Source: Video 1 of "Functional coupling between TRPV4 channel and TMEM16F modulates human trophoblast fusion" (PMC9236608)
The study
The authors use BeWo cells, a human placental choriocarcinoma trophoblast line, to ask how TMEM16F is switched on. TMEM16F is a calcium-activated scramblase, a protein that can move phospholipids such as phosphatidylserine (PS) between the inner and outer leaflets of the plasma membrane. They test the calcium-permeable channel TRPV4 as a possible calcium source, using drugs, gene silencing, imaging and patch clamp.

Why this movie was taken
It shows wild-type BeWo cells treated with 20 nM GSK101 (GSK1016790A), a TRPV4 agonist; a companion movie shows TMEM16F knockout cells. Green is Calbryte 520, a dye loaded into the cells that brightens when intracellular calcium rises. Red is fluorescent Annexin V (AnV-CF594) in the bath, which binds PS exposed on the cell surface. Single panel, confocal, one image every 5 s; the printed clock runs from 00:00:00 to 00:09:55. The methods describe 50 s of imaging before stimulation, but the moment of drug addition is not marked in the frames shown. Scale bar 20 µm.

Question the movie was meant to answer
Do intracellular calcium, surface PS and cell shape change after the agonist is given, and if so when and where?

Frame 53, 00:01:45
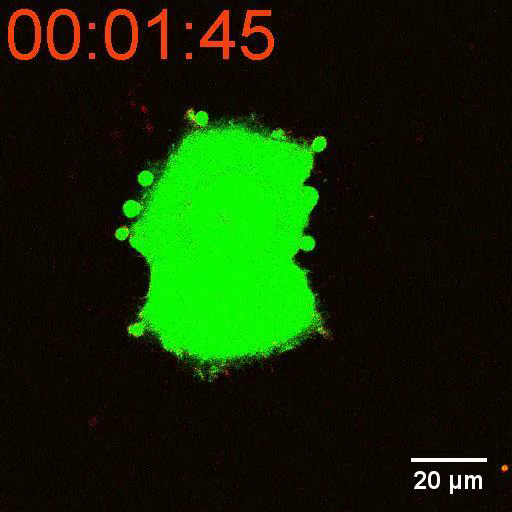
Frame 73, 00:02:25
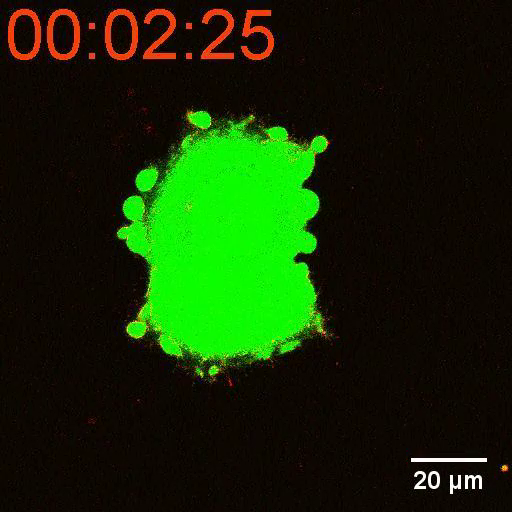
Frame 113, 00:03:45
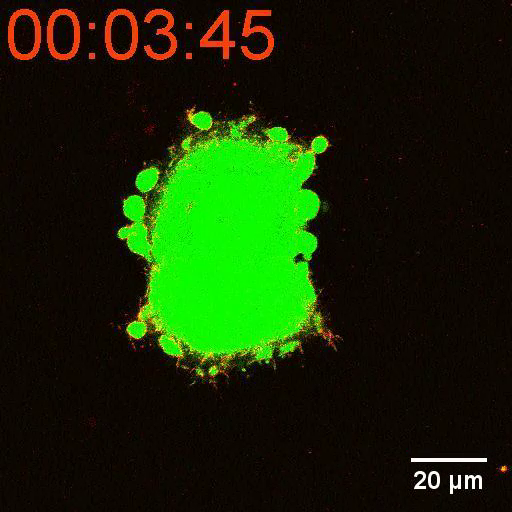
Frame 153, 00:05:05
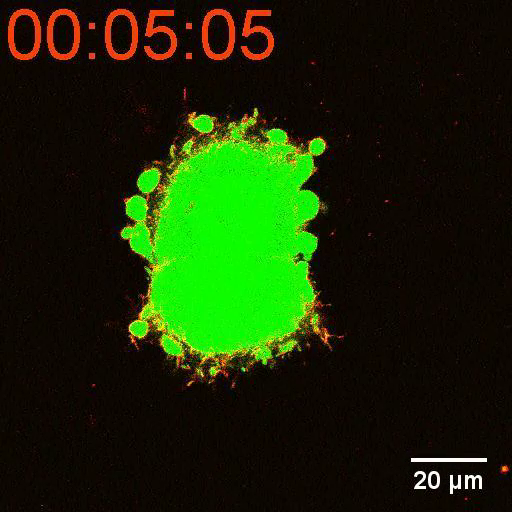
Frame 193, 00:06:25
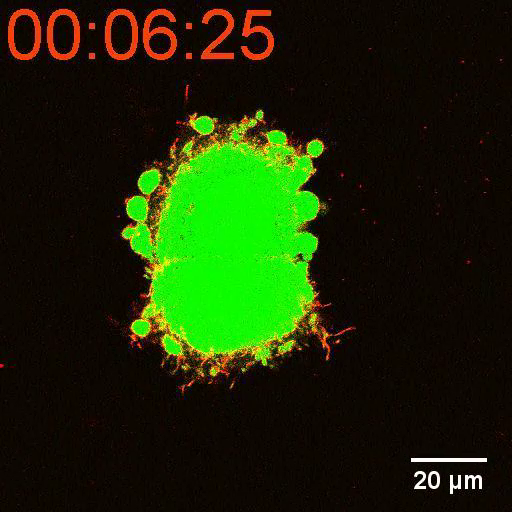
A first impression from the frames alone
Blebs inflate for about a minute, then stay at fixed size for over seven minutes; some may be sealed off from the cell. Seen: buds are present by 00:01:25, swell to a few micrometres by about 00:02:10-00:02:25, then neither retract nor grow much to 00:09:55. On the upper cell's far flank, several dye-filled spheres sit outside a dim fringe with little visible neck as the thick body draws inward. Known: cortex-driven blebs in other cells usually retract within minutes as actin and myosin reassemble. Inference: sustained calcium may block cortex rebuilding. Alternatively, blebs may pinch nearly shut and become stable vesicles with no cortex to retract them, which the notes did not consider. Both cells stop growing blebs at a similar time, which suggests a shared limit such as pressure or membrane supply.

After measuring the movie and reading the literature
Calcium-triggered blebs inflate, then stop without retracting
In one movie of two placental cells given a drug that opens a calcium channel, all eight blebs that could be measured inflated within about a minute and none retracted over the next seven minutes, although why they stop is untested.

What cannot be tested comes first: there is no photobleaching, no cytoskeletal marker, no calcium removal and no second wild-type movie at this dose. The cause of the arrest is therefore open, and the claim covers eight blebs on two cells.

Seen: after 20 nM TRPV4 agonist the two trophoblasts fill with calcium at about one minute and push round blebs from their margins. Of ten candidates, eight could be fitted. All eight reached 90% of plateau by 100-130 s, at 3.6-6.4 um, and none retracted in the next seven minutes. The first reader's observation is confirmed, with a limit on 'fixed size': three of eight hold within 1.5% at both thresholds, the others drift by 1-14%, and C and D shrink slowly. The whole outline meanwhile shrinks 13%, and the body section by up to 23%, part of which is masking.

Are the blebs sealed? In four of four tested, the in-plane green link to the body weakens, and Annexin comes to ring them. The timing speaks against sealing as the brake: B's link brightened as growth ended, A's was weak while still growing, and G looked broadly joined to the body in this plane when it stopped. A neck outside the plane is likely. The blebs are not loose, since five of five move far less than free spheres would. Dye near saturation hides any exchange. The point that both cells stop together rests on one lower-cell bleb.

Inferred, about 60%: calcium that stays high prevents the cortex rebuilding that retracts ordinary blebs. In DLD1 cells calcium falls as cortex reassembles, and an ionophore prolongs expansion and enlarges blebs. Those blebs eventually fuse, whereas these stop, so a second limit is needed, perhaps membrane supply, lost pressure or narrowed necks. TMEM16F-dependent membrane expansion is known, but here growth is largely over while Annexin only begins to rise.

None of three other movies has blebs. One is a single rounded knockout cell, and two are at a hundredfold lower dose, so they are weak controls. The paper mentions 'dramatically remodeled' membrane and microparticles and prints this cell pair at 3 and 10 min in Figure 2A; keyword reading and the figures opened show no bleb measurements. What remains new is a measured growth-and-stop course in a new cell type and trigger: a new case of a known behaviour.

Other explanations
1. Sealed or nearly sealed blebs cause the stop (about 15%, lowered on recheck). FOR: late Annexin rings and weakening in-plane links. AGAINST: B's link grew brighter as growth ended; A's was already weak during growth; links and rings change minutes after arrest; right-flank G plateaued at a similar time while looking broadly joined to the body. One plane, so necks may lie outside it. Photobleaching is the needed test and cannot be run. Free vesicles are excluded by lack of motion in 5 of 5; tethered sealed ones are not.
2. Membrane supply or scramblase-driven limit (about 15%). FOR: published TMEM16F-dependent membrane expansion; the authors report no remodelling in knockouts. AGAINST: growth is largely over while Annexin is only starting to rise and Annexin climbs for 7 more minutes, though Annexin binding lags; the one knockout cell seen was rounded and the paper's knockout calcium rise is smaller.
3. Drift, threshold or saturation artefact (under 5%). The stop survives two thresholds; the exact percentage change does not for C, E and H.
4. Osmotic or dying-cell blebs (about 5%, overlaps 1 and 2). No viability dye; saturation would hide a small dye loss.

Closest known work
PMC7817837 (opened): nearest. Same: high calcium favours expanded blebs, falling calcium accompanies retraction, and an ionophore prolongs expansion and enlarges blebs. Differs: DLD1 cells that already bleb; ionophore blebs fuse. Left as new: a measured growth-then-stop course without retraction for 8 blebs in 2 trophoblasts after TRPV4 activation.
PMC6345885 (opened): ionophore gives TMEM16F-dependent membrane expansion and then ectosome shedding in Jurkat cells; no single-bleb arrest found in passages read.
PMC8371123 (opened): TMEM16F and dynamin membrane reservoirs, over 50% expansion in 5-30 s, later shedding; no bleb size course found.
PMC7312528 (opened): P2X7-driven blebbing linked to TMEM16F; events counted, no plateau found.
PMC3931818 (opened): blebs on a thin neck can raise calcium and repair separately from the body; different trigger.
PMC4632591 (search abstract only): retraction thought to need a reformed cortex. PMC5454083 (search abstract only): GnRH-induced blebbing lasting at least 90 min, with turnover.

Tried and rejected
Free-floating vesicles: rejected (5 of 5 barely move). Dye brightness as an exchange test: rejected, near saturation. Pair-wide arrest as evidence of a shared limit: not accepted, 1 lower-cell bleb. An earlier start in the lower cell: withdrawn on recheck, D grew on an existing projection and E starts nearly as early. A 23% body loss as the sole figure: softened to 13-23% because the mask loses right-flank blebs. Apparent shrinkage of J: rejected as a fit changing while it separates. F: merged, fit failed. Knockout as proof that TMEM16F is needed for blebs: rejected, one rounded cell.

